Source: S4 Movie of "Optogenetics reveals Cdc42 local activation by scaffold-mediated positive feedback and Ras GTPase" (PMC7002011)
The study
The authors use a blue-light tool (CRY2PHR-CIBN) in Schizosaccharomyces pombe, designed to bring a protein to the plasma membrane, and genetics, to study how the polarity GTPase Cdc42 is locally activated.

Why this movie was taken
It tests cells lacking the scaffold protein Scd2 (scd2Δ). Top row: Opto control, CRY2PHR-mCherry alone. Bottom row: OptoQ61L, CRY2PHR-mCherry fused to constitutively active Cdc42. Three pairs of panels, left to right: CRIB-3GFP (sensor of active Cdc42), Pak1-sfGFP (Cdc42 effector kinase) and Scd1-3GFP (Cdc42 activator, a GEF). In each pair the left panel is GFP in inverted black and white (darker means more signal) and the right panel is the mCherry construct in magenta. Spinning disk confocal, single plane; GFP imaging also supplies the activating blue light. The paper attributes internal globular and filamentous signal in Scd1-3GFP images to autofluorescence. 30 time points over about 90 s. Scale bar 2 µm.

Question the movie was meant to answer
Without Scd2, does the distribution of each GFP-tagged protein change during blue-light illumination, and does it differ between OptoQ61L and control cells?

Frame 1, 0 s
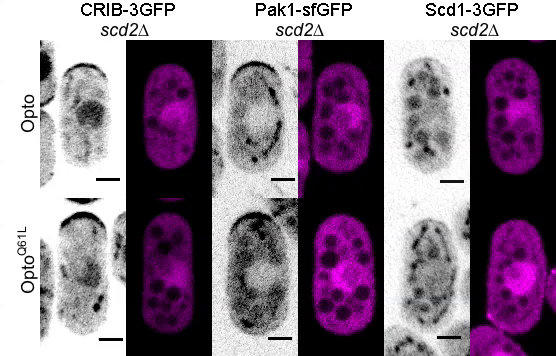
These rod-shaped fission yeast cells choose where to grow through Cdc42, a GTPase that marks the poles when GTP-bound. CRIB reports that active form, Pak1 is a kinase that binds it, and Scd1 is a GEF that loads Cdc42 with GTP. From other work, Scd2 joins Cdc42-GTP, Pak1 and Scd1 in one complex, bringing the activator to Cdc42 that is already active, a positive feedback [PMC7565336]. These cells lack Scd2. Blue light should make CRY2PHR bind CIBN, anchored at the plasma membrane in related strains [PMC7565336], carrying GTP-locked Cdc42 to the cell sides. CRIB and Pak1 could then follow by direct binding; whether Scd1 follows tests the need for the scaffold.

At the start, both CRY2PHR constructs are still mainly in the cytosol and nucleus, left out of round vacuoles, with only a small edge accumulation in the OptoQ61L Scd1 cell. The CRIB and Pak1 cells each hold a cap at one pole, in control and OptoQ61L alike, so endogenous Cdc42 can still be polarized without Scd2. CRIB also fills the nucleus, whereas Pak1 is excluded from it. Scd1 forms no dense cap, only a very faint thin line along one pole in both cells, consistent with poor but not absent retention there; its internal dots and threads are attributed to autofluorescence, and similar structures in the Pak1 cells may be too.

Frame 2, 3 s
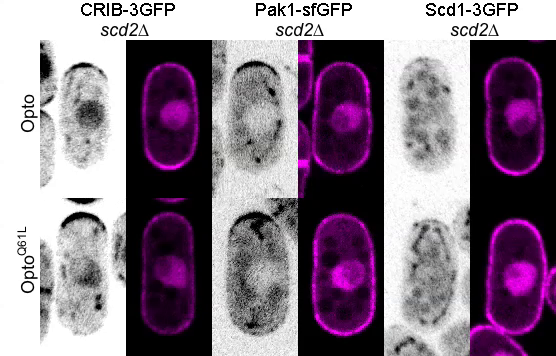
Blue light has switched CRY2PHR into its CIBN-binding state, and most of the cytosolic pool has been captured at the plasma membrane within about 3 s. All six cells now carry the construct around the whole cortex, sides as well as poles, while their cytosol has lost roughly two thirds to three quarters of its signal. In related strains, half of a CRY2-Cdc42 pool reaches the cortex in about 1 s [PMC7565336], so this speed is expected. The nuclear pool mostly stays behind, probably because the nuclear envelope separates it from CIBN and export is slower.

Control and OptoQ61L cells are recruited almost alike, the OptoQ61L cells keeping slightly more in the cytosol, so constitutively active Cdc42 now probably lines the sides of the OptoQ61L cells, more weakly in the CRIB cell. The GFP-tagged proteins have not clearly followed: CRIB and Pak1 keep their polar caps without a distinct lateral rim, and Scd1 shows no new cortical enrichment. Binding to the new Cdc42 may simply lag behind its delivery, so it is too early to judge the scaffold's role.

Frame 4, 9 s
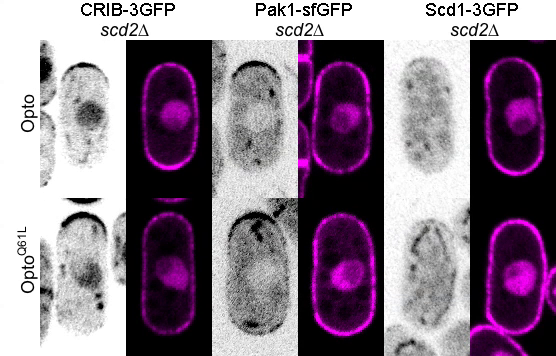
Pak1 is starting to join the delivered Cdc42. In the OptoQ61L cell, a thin Pak1 edge rises along one side and around the far pole by 6 s and is still there at 9 s, whereas the control cell's edge stays below its cytoplasm. Recruitment therefore trails delivery by only a few seconds, as direct binding of the kinase to Cdc42-GTP would allow. The other side shows no clear edge yet.

The membrane is meanwhile collecting the last of the cytosolic construct: some 10 to 20% of the starting cytosolic pool remains by 9 s, and vacuoles stand out less as the cytoplasm darkens. The nuclear pools persist, as expected if export limits their release.

CRIB shows no convincing lateral rim, perhaps because that cell carries less construct, and both CRIB and Pak1 keep their strong polar caps. Endogenous polarity sites therefore still hold most of the cortical effector.

Scd1 gains no cortical signal in either cell. Internal globules fade in the Scd1 cells and Pak1 cytoplasm becomes more even, in control and OptoQ61L alike, which fits bleaching autofluorescence rather than protein relocating.

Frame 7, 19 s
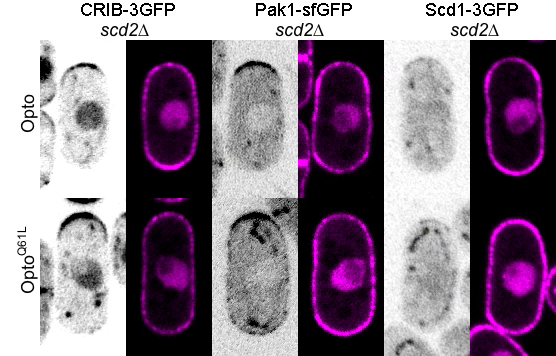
Pak1 is now joining the delivered Cdc42 around most of the OptoQ61L cell. The thin, patchy edge that began on one side and the far pole now appears on the other side too, while the control cell, with just as complete a rim of construct, shows none. This fits Pak1 binding Cdc42-GTP directly, without Scd2. The rim stays much weaker than the polar cap, which has not visibly been depleted, so most cortical Pak1 is still at the endogenous site.

CRIB still shows no lateral rim that I would separate from the cytoplasmic edge in the OptoQ61L cell. That cell's weaker construct signal, or CRIB held in the cap and nucleus, could limit any response. In the control cell, the CRIB cap draws in from its shoulders toward the tip from about 16 s.

Scd1 remains off the sides in both cells, though active Cdc42 has presumably lined the OptoQ61L membrane for over 15 s. Its internal globules fade further, while a thread near one pole persists; this is probably autofluorescence, not recruited GEF.

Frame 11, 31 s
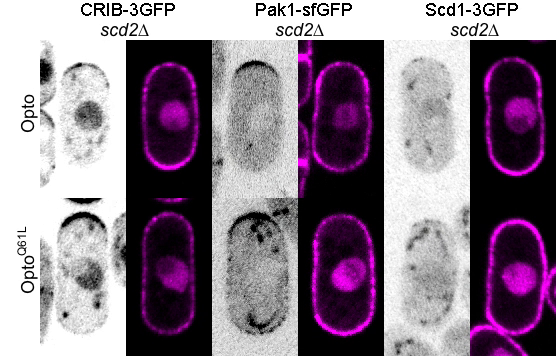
The control CRIB cell is losing active Cdc42 from its polar zone: the dense cap thins by about 22 s and breaks into a weaker, patchy arc that reaches further onto one shoulder, with no clear recovery by 31 s. Nuclear CRIB falls only slightly meanwhile, so bleaching or focus drift alone is unlikely. Since this cell received no active Cdc42, the change is probably endogenous turnover; Cdc42 zones fluctuate in wild-type fission yeast [PMC7464287], and missing Scd2 feedback may make this one less stable. The OptoQ61L CRIB cap stays strong, though its saturated display could hide modest swings, and one cell of each cannot show that Q61L protects it.

Away from that cap, the OptoQ61L CRIB cell's cytoplasm clears while its edge does not, leaving a very faint line at the far pole and one side, best seen over several time points. CRIB may thus be starting to mark the delivered Cdc42.

Pak1 keeps its thin, patchy rim in the OptoQ61L cell. The curved structure inside the far pole is probably autofluorescence, not a second cap. Scd1 still gains no lateral rim in either cell, which increasingly favours a need for Scd2 over a simple delay. With the globules faded, Scd1-3GFP looks higher in the nucleus than in the cytosol of both cells.

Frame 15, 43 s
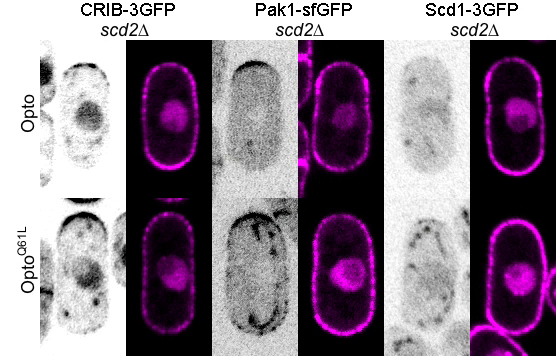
The control CRIB cell is rebuilding its zone of active Cdc42 at the same pole. The weak arc at 34 s strengthens at the tip and along one shoulder by 37 s, dips at 40 s, then gathers into denser patches at and just beside the tip by 43 s. Even without Scd2, endogenous Cdc42 can evidently regain local activity, perhaps through the other GEF, Gef1, or through the trace of Scd1 at the pole. The OptoQ61L CRIB cap persists, slightly thinner on one shoulder. Its faint edge at the far pole and one side also persists, only just above the cytoplasm, while the control cell has no such edge; this fits weak CRIB binding to the delivered Cdc42.

Pak1 keeps its patchy rim along the OptoQ61L cell's sides, absent in the control, so effector binding is sustained without the scaffold. Curved threads and dots just inside its cortex shift and lengthen along one side; these are probably autofluorescent organelles and should not be counted as rim.

Scd1 still forms no continuous lateral rim in either cell; the dots near the OptoQ61L pole lie mostly inside the membrane and resemble its earlier autofluorescence. Active Cdc42 thus still recruits Pak1 but not, visibly, its GEF.

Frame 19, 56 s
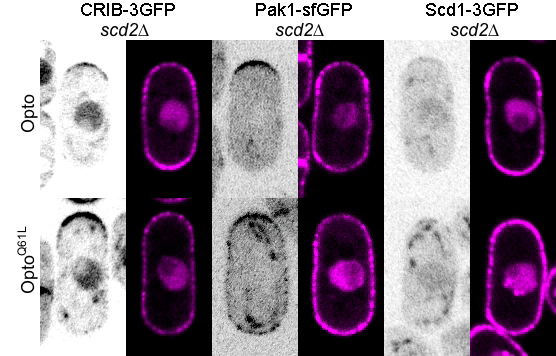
The control CRIB cell again fails to hold its rebuilt zone of active Cdc42: the tip patches spread into an arc along one shoulder by 47 to 53 s, then thin by 56 s. This second weakening strengthens the idea of a fluctuating endogenous zone, though bleaching may add to it. The OptoQ61L CRIB cap remains dense, and its faint edge along one side and the far pole is slightly clearer as the cytoplasm dims.

Pak1 remains on the OptoQ61L cell's sides as a rim of small patches, absent from the control. Its polar cap looks thinner and more broken than at 43 s, while the control's stays solid. Delivered Cdc42 may be drawing kinase from the pole, but one cell and a small change cannot settle this.

Scd1 still gains no lateral rim, even with dense construct around the OptoQ61L cell. Construct left in that cell's nucleus gathers into bright foci from about 50 s, probably because light-activated CRY2 oligomerizes, as known from other work [PMC5601944].

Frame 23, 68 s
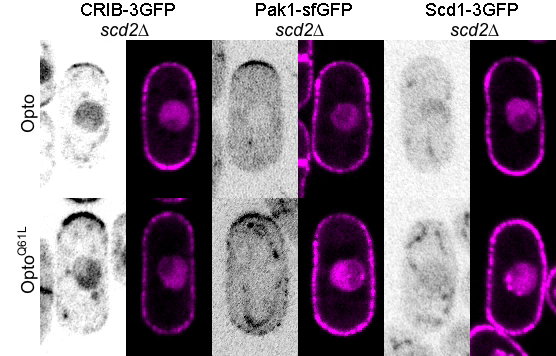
The system has settled into a near steady state at the sides: delivered Cdc42 holds some Pak1 on the membrane, but still no visible Scd1. Pak1 keeps its thin, patchy rim on the OptoQ61L sides, and the control cell, with an equally continuous rim of construct, still has none.

The OptoQ61L Pak1 cap goes on thinning slowly through 68 s, which would fit kinase leaking to the new sites on the sides. The control cap, with no Q61L present, also thins abruptly at 68 s, so polar turnover or bleaching could explain both.

In the control CRIB cell, active Cdc42 almost leaves the tip at 59 s, returns as a denser patch at 65 s and weakens again by 68 s, a swing within about 10 s. The OptoQ61L CRIB cap persists, with the same faint edge at the far pole and one side.

Threads and dots inside the OptoQ61L Scd1 cell rearrange without forming a lateral line, probably autofluorescent organelles such as mitochondria. More than a minute after construct delivery, slow recruitment becomes a poorer explanation for absent Scd1, though recruitment below detection remains possible.

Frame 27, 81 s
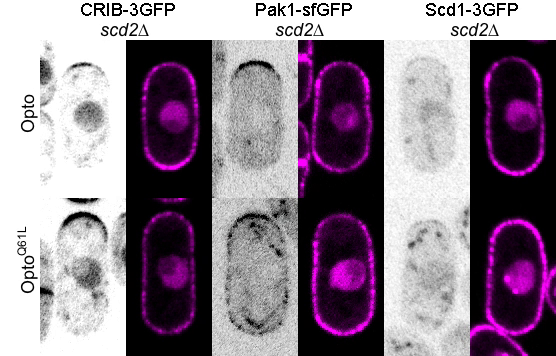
Delivered Cdc42 is still holding Pak1 on the membrane without Scd2, and the balance has barely shifted. In the OptoQ61L cell, the patchy Pak1 rim is easier to follow along the sides by 81 s, mostly because the thread beside it, clear at 71 s, fades from the plane. I would not call that new recruitment. The control cell still has no rim, and its polar cap, thin and patchy at 68 s, stays so until about 78 s and is dense again at 81 s, which favours local turnover over bleaching for that dip.

The zone of active Cdc42 in the OptoQ61L CRIB cell reaches further down one shoulder from 74 s, as it did briefly near 50 s. This could be Q61L adding binding sites beside the cap, but the control zone also wandered onto a shoulder, so endogenous drift is as likely. The control CRIB zone flickers: it darkens at the tip at 74 s, weakens at 78 s and gathers into a compact, dense cap at 81 s.

Scd1 again forms no lateral rim. Dots near the OptoQ61L pole rearrange inside the cell, as autofluorescent organelles would, so active Cdc42 and effector at the sides still do not visibly bring the GEF.

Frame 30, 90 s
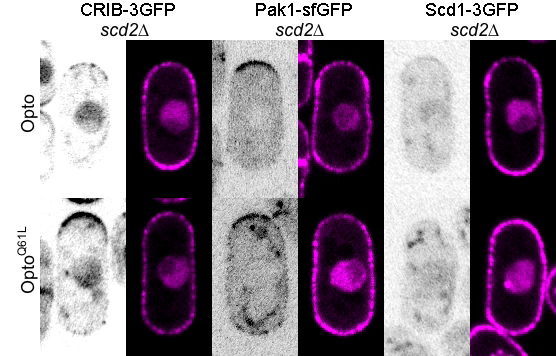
The endogenous Cdc42 zone in the control CRIB cell collapses again. The compact cap of 81 s extends onto one shoulder at 84 s, thins to an arc by 87 s and is almost gone by 90 s, while nuclear CRIB remains. Repeated gain and loss over seconds to tens of seconds fits unstable local activation, perhaps because Scd2 feedback is missing, though no wild-type cell is shown here. The OptoQ61L CRIB cap stays dense.

Pak1 still marks the OptoQ61L sides, but its rim is fainter and more broken than at 81 s, and its cap thins too from 84 s, perhaps from bleaching or focus; the control still has no rim. Threads inside the far pole are probably autofluorescence.

Scd1 ends without a lateral rim in either cell. After 90 s, the Pak1 pair supports effector binding without Scd2, whereas GEF recruitment to the sides is not detected, consistent with Scd2 linking active Cdc42 to Scd1. CRIB ends with only a very faint edge on one side and the far pole of the OptoQ61L cell, which the control lacks: weak support in the same direction as Pak1.

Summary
Fission yeast mark growth sites with Cdc42-GTP, which binds Pak1; from other work, Scd2 can link that complex to the activator Scd1 [PMC7565336]. At 0 s in these scd2Δ cells, CRIB and Pak1 already form a cap at one pole, while Scd1 forms only a very faint polar line, so Cdc42 can be locally active with little Scd1. Blue light moves most of both constructs from the cytosol to the whole membrane by about 3 s and 80 to 90% by 9 s, while a nuclear pool stays behind. In the OptoQ61L cell, Pak1 then joins the delivered Cdc42: an edge on one side and the far pole by 6 s, a patchy rim on both sides by 19 s, still present but broken at 90 s. The control cell gains none. Pak1 remains strongest at the pole. Scd1 never forms a lateral rim, and its dots and threads are probably autofluorescence. In the control CRIB cell, the polar active zone repeatedly weakens and reforms, nearly vanishing at 90 s; the OptoQ61L cap persists, though its saturated display could hide swings.

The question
The movie answers this partly. Pak1 differs between the cells: the OptoQ61L cell gains a weak rim along its sides that the control lacks (from 6 to 19 s onward; here 43, 68 and 90 s), so Pak1 can be recruited without Scd2. Scd1 shows no lateral gain in either cell from 9 to 90 s, despite dense construct, consistent with the Scd2-dependent Scd1 recruitment reported elsewhere [PMC7565336]. CRIB points the same way as Pak1 but weakly: from about 20 to 30 s, a very faint edge stands out at the far pole and one side of the OptoQ61L cell as its cytoplasm clears, and not in the control. Autofluorescence hides the other side, and that cell carries less construct. Changes in the CRIB caps cannot be assigned to Q61L. With one cell each, and no *scd2*+ cell, Scd1 recruitment below detection remains possible.

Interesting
The control CRIB zone weakens by 31 s, partly rebuilds by 43 s, almost goes at 59 s, is compact at 81 s and is nearly gone at 90 s. Active Cdc42 may be unstable without Scd2 feedback; in the companion *scd2*+ movie, the control cell's CRIB cap also fluctuates, but less, and keeps more of its signal. I am fairly sure of the fluctuation, unsure of its cause. Compare many scd2Δ, wild-type and gef1Δ cells, without CRY2 activation.

The construct's membrane rim, fairly smooth at 9 s, becomes beaded by 43 s in several cells, control included, and bright foci appear in the OptoQ61L Scd1 cell's nucleus (from about 50 s; 68 and 90 s). Light-activated CRY2 may be clustering; moderately sure. A less oligomerizing CRY2 variant could test this, and whether clustering shapes the patchy Pak1 rim.

Pak1 stays far denser at the pole than on the sides, although the pole of that cell carries about a quarter less construct. Polar partners may stabilize it, or usable Q61L may be scarce; I cannot tell which. Titrate Q61L delivery and measure Pak1 turnover by FRAP at both sites.

